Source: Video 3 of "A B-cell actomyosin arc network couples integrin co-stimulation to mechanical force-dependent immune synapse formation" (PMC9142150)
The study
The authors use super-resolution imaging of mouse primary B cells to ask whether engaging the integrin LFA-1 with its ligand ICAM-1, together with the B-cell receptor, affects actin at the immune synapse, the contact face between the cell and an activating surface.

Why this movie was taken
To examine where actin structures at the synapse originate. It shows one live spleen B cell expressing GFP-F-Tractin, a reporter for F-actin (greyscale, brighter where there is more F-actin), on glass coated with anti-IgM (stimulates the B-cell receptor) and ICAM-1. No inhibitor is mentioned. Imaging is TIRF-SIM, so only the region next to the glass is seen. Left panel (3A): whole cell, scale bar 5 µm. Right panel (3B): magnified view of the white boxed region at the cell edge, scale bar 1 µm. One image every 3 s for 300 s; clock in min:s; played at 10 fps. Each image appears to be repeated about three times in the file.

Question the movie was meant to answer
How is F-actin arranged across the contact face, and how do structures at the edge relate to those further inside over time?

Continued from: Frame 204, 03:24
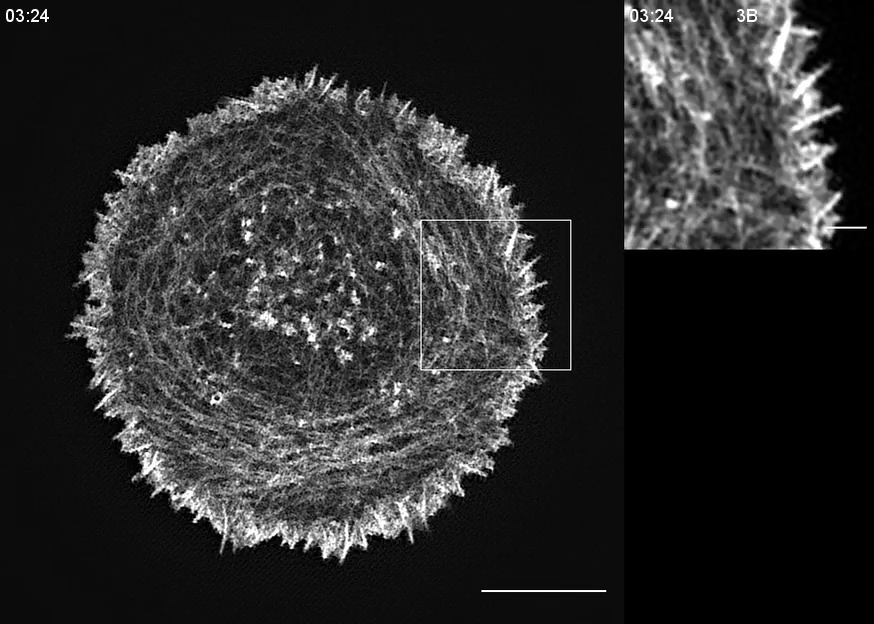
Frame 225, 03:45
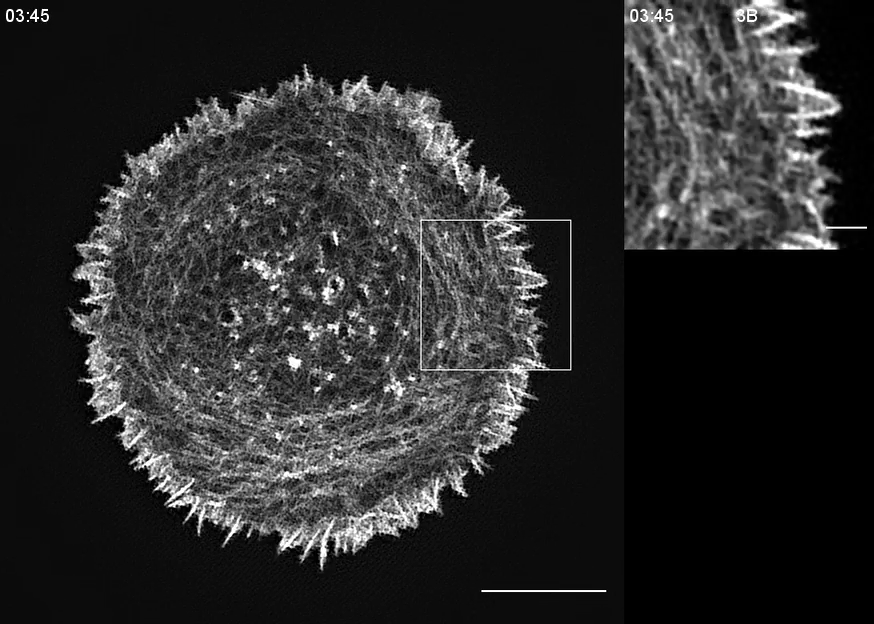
The B cell now delivers the swept spike to the outer border of its arcs, its clearest spike-to-arc step so far. In the box, the edge-parallel bundle seen at 204 s keeps moving inward to 213 s, roughly half a micrometre further, while fresh spikes grow outside it. It then thins to a fine strand lying alongside the outermost arc filaments and slows from about 4 to under 2 µm per minute, coming nearly to rest by 225 s. That slowdown fits transfer from fast rim flow to the slow arc network. Another strand already lay close by, so the two may have merged, and the swept bundle's own fate inside the arcs cannot be separated.

Elsewhere the rim stays spiked: a rounded, webbed front lower down at 207 s is breaking up by 210 s, and by 225 s two neighbouring spikes meet at their tips as a narrow wedge, perhaps zippered by crosslinkers.

The inner arcs become longer and more parallel from about 213 s, as myosin II tension would produce. The border ring's wall fades almost to background by about 216 s, though its dark hole stays in place. Other rings and compact clumps stand out centrally by 225 s.

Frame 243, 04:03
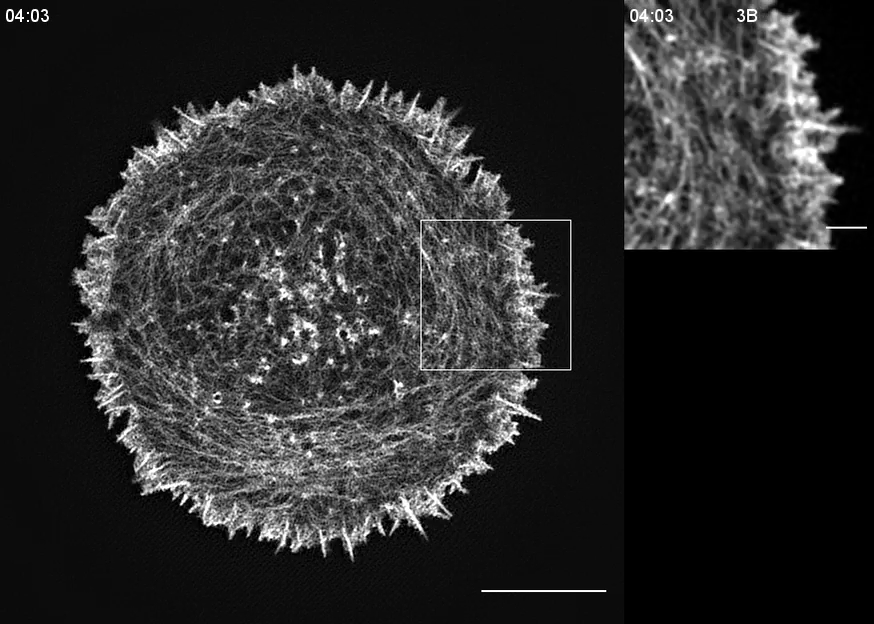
The B cell drives one spike out beyond its former front, then fills the rim around it with mesh. In the box, the two spikes of the wedge sharpen at their shared tip, which advances by roughly half a micrometre between 225 and 240 s. Unlike the earlier spike rows left by mesh loss, this is real outgrowth, at about 2 µm per minute, probably formin or VASP elongation of a bundle. The upper arm tilts, curves at its root by 237 s and is lost by 240 s without joining an arc. Dense mesh then webs the lower spikes, consistent with renewed Arp2/3 growth, and the long spike thins by 243 s.

At 228–231 s an oblique strand again runs from the inner arcs toward the lower rim. The arcs later splay into crossing bundles, so their alignment, like any myosin II tension behind it, is transient.

Central foci gather into clumps and crescents around dark holes. The border ring, faintest at about 228 s, rebuilds its wall around the same hole by 240 s.

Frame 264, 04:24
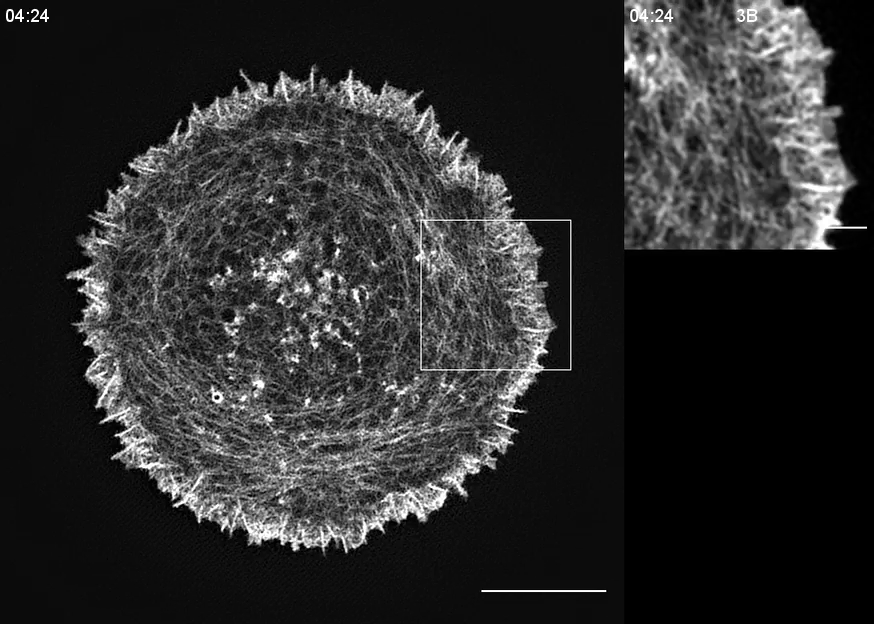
The B cell absorbs the long spike back into a webbed front, so even a bundle that truly grew outward is short-lived. In the box, dense mesh swells beside the spike at 249–252 s, consistent with Arp2/3 growth, while its outer part dims and its root stays bright. That root shifts inward by at most a quarter of a micrometre and is no longer distinct by 261 s, leaving several ribs. The spike was probably dismantled or dispersed near the rim rather than delivered whole to the arcs. Another spike stands out lower down by 261 s, and by 264 s mesh has filled in around it, making a tented edge.

Behind the rim, an oblique strand approaches the lower spikes at 246 s, but the inner arcs then loosen into a crosshatched mesh, suggesting their alignment needs continual renewal. A bright patch gathers on them by 261 s.

Near the broad arcs, a large clump breaks up after 252 s, whereas the border ring regains a bright, complete wall, so actin at this fixed site has been renewed while neighbouring foci have come and gone.

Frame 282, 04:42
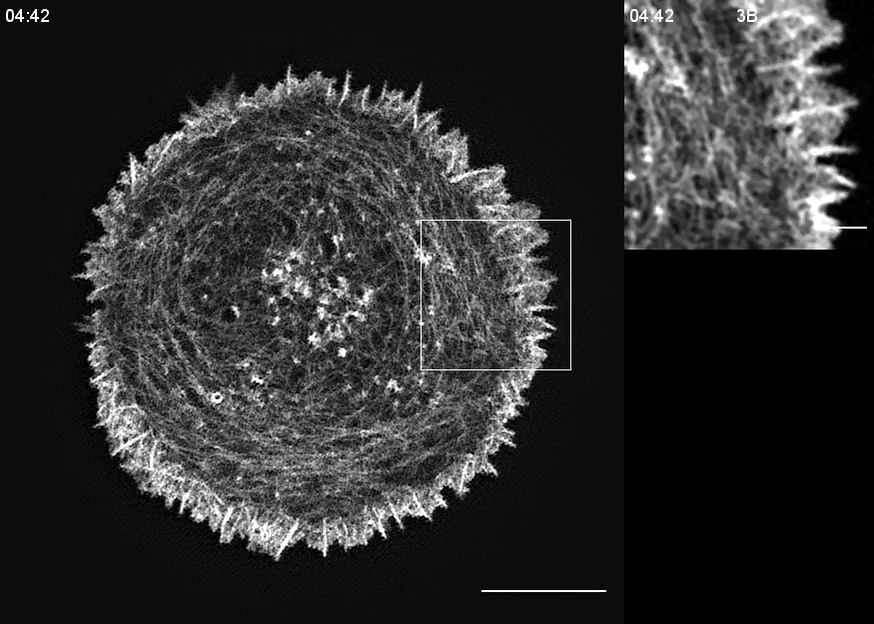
The B cell draws another rim bundle inward. In the box, the root of the lower spike seen at 264 s shifts inward by roughly half a micrometre by 273–276 s, consistent with retrograde flow at 2–3 µm per minute. The spike curves as it goes, with its inner end hooking toward the edge direction at 273 s. By 279 s it is fainter, and it is lost by 282 s without visibly joining an arc, so depolymerisation remains possible. This one moves nearly end-on, unlike the bundle swept in broadside from 189 to 225 s.

A rounded, webbed lobe fills in ahead of it at 267–270 s, probably Arp2/3 growth, then splits into a new row of spikes by 279–282 s.

The inner arcs recover straighter, more parallel strands from about 273 s, and their bright patch condenses into foci, perhaps under myosin II tension. Central clumps compact into a tighter cluster, while the border ring persists with a bright wall. Elsewhere, faint F-actin projects beyond one stretch of rim, probably a ruffle lifting off the glass.

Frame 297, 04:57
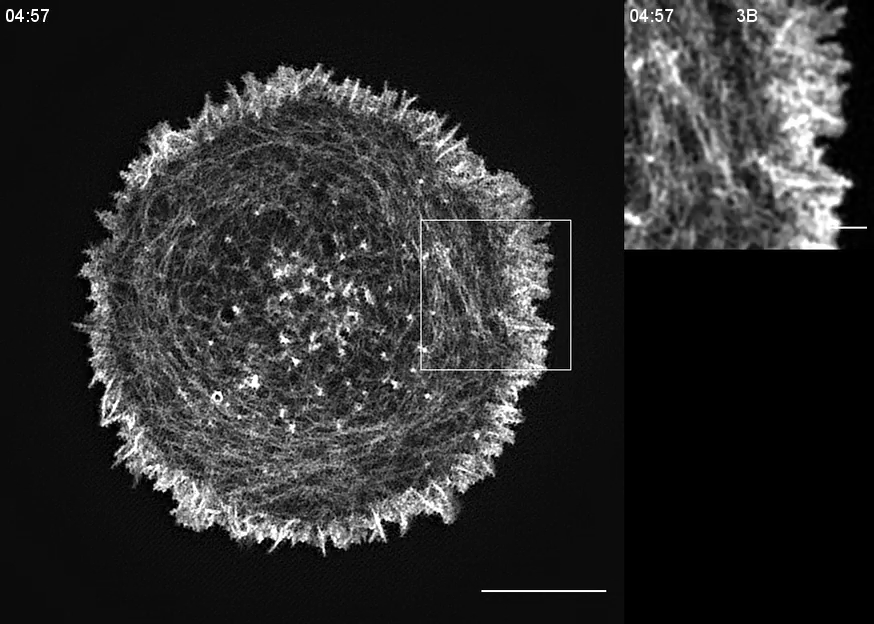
The B cell ends the recording still cycling its rim from spikes to web, while both rim bundles and arcs extend toward each other. In the box, dense mesh spreads from the upper edge from 285 s and fills around most spikes by 294 s, consistent with Arp2/3 growth; small ribs re-emerge in it by 297 s. One lower spike is drawn inward at the same time: its bright root shifts by roughly 0.7 µm from 285 to 297 s, about 3–4 µm per minute and slowing, while its outer part fades into the rim and its inner end hooks.

Behind it, loosely crossed filaments become two or three long, straight bundles by 294 s, running obliquely from the inner arcs toward the lower rim. By 297 s they end close to that root without a clear join. Myosin II tension could align them. With the bundle followed to the arc border by 225 s, this supports rim spikes feeding arcs, although most spikes fade before reaching them.

The central cluster, compact with small rings at 288 s, breaks into scattered foci, while the border ring stays in place, as it has since the start.

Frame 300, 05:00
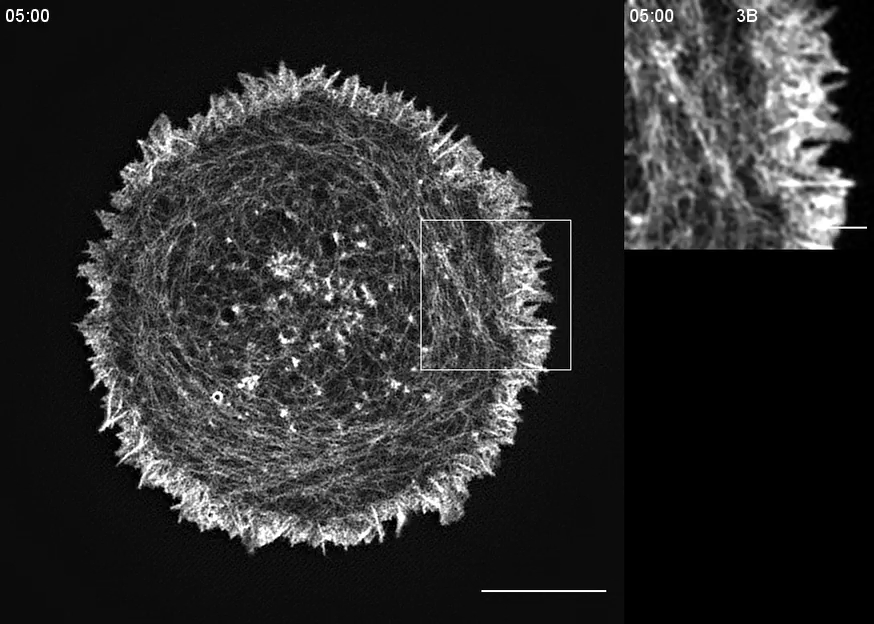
The B cell is already reopening its webbed rim into spikes in this last 3 s, so the web-to-spike switch can take a single frame. In the box, the dense, blunt front above the gap splits into separate points, and bright bundles cross in an X inside the mesh. This fits branched network being lost around, or sorted into, linear bundles. Lower down, a thinner, straighter spike stands out. The hooked inner end of the bundle drawn inward before it fades to faint strands no deeper than they were, so that bundle is lost at the base of the rim and is not seen to enter an arc.

The oblique bundle from the inner arcs holds its place, and its outer end frays into fine strands that approach the rim just inside that spike. They are near but not clearly joined, so the link between edge and arcs is likely but unproven at this spot.

Some central foci gather into a compact cluster, while the border ring persists with a bright wall.

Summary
This spread B cell keeps a steady, zoned synapse about 19 µm wide while rebuilding its F-actin within seconds. A dense, spiky rim surrounds a ring of arcs, which encloses a fine mesh with bright foci. The rim alternates between webbed lobes, probably Arp2/3-driven, and spikes, probably formin- or VASP-built bundles (spiked at 01:18 and 03:24, webbed by 02:54). Spikes often emerge as mesh is lost around them, though one truly grew outward at 03:45–04:00. Bundles in the rim move inward at about 3–4 µm per minute, and several tilt parallel to the edge as they go (00:42–00:57, 02:30–02:42, 03:09–03:45). The broad arcs behind slide inward far more slowly, at a few tenths of a micrometre per minute, while their alignment sharpens and loosens. Central foci gather and disperse throughout. In T cells, rim flow and myosin-contracted arcs formed from formin-made filaments help centralise receptors (PMC5560663); receptors and myosin were not imaged here. In a companion cell, myosin IIA lay on the arcs and was almost absent from the outermost micrometre.

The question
The movie answers the arrangement clearly: spikes in branched-looking mesh at the edge, edge-parallel arcs inside, and foci over mesh at the centre. It also supports arcs arising from rim bundles. The best case is a spike that tilts from about 02:54, turns parallel to the edge by 03:24, moves well over 1 µm inward, then slows beside the outermost arc filaments by 03:45. The bundles at 00:42–00:57 and 02:30–02:42 show the same tilt and inward motion but fade at the inner border of the rim. Spike roots also moved inward at 04:24–04:36 and 04:45–04:57, and oblique strands linked the arc zone to spike roots (01:33, 03:21, 04:54). The last step, incorporation into a moving arc, was not resolved, because the best case ends beside a strand already there, and other spikes dissolved near the rim. No ICAM-1-free cell is in this movie; one companion cell on anti-IgM alone showed weaker edge-parallel alignment, which is suggestive but a single comparison.

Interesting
1. One F-actin ring, about half a micrometre across, stays within about 0.15 µm of the same spot at the arc–centre border for all 300 s. Its hole fills to a solid spot near 02:06, and its wall fades almost to background near 03:48 before rebuilding. It could be a podosome-like adhesion or actin around a fixed invagination. Persistence is certain, identity is not. Test with vinculin, clathrin and membrane markers.

2. The rim band widens from about 0.8 to 1.1 µm and brightens while bright central F-actin falls from about 4.3 to 1.6 µm², and cell area grows only about 3%. Actin or Arp2/3 activity may shift from centre to edge. Central foci in B-cell synapses depend on Arp2/3 (PMC6917489). Confidence is moderate, since one cell was filmed and TIRF contact could change. Test by measuring both zones in many cells, with Arp2/3 imaging and CK-666.

3. Inward speed drops roughly tenfold between rim and arcs, so bundles should pile up and align where the zones meet. The speeds are fairly certain; that the slowdown itself makes arcs is a guess. Test by tracking bundles with myosin II labelled or inhibited, and with formins inhibited, using SMIFH2 cautiously because it also affects myosins (PMC8121067).

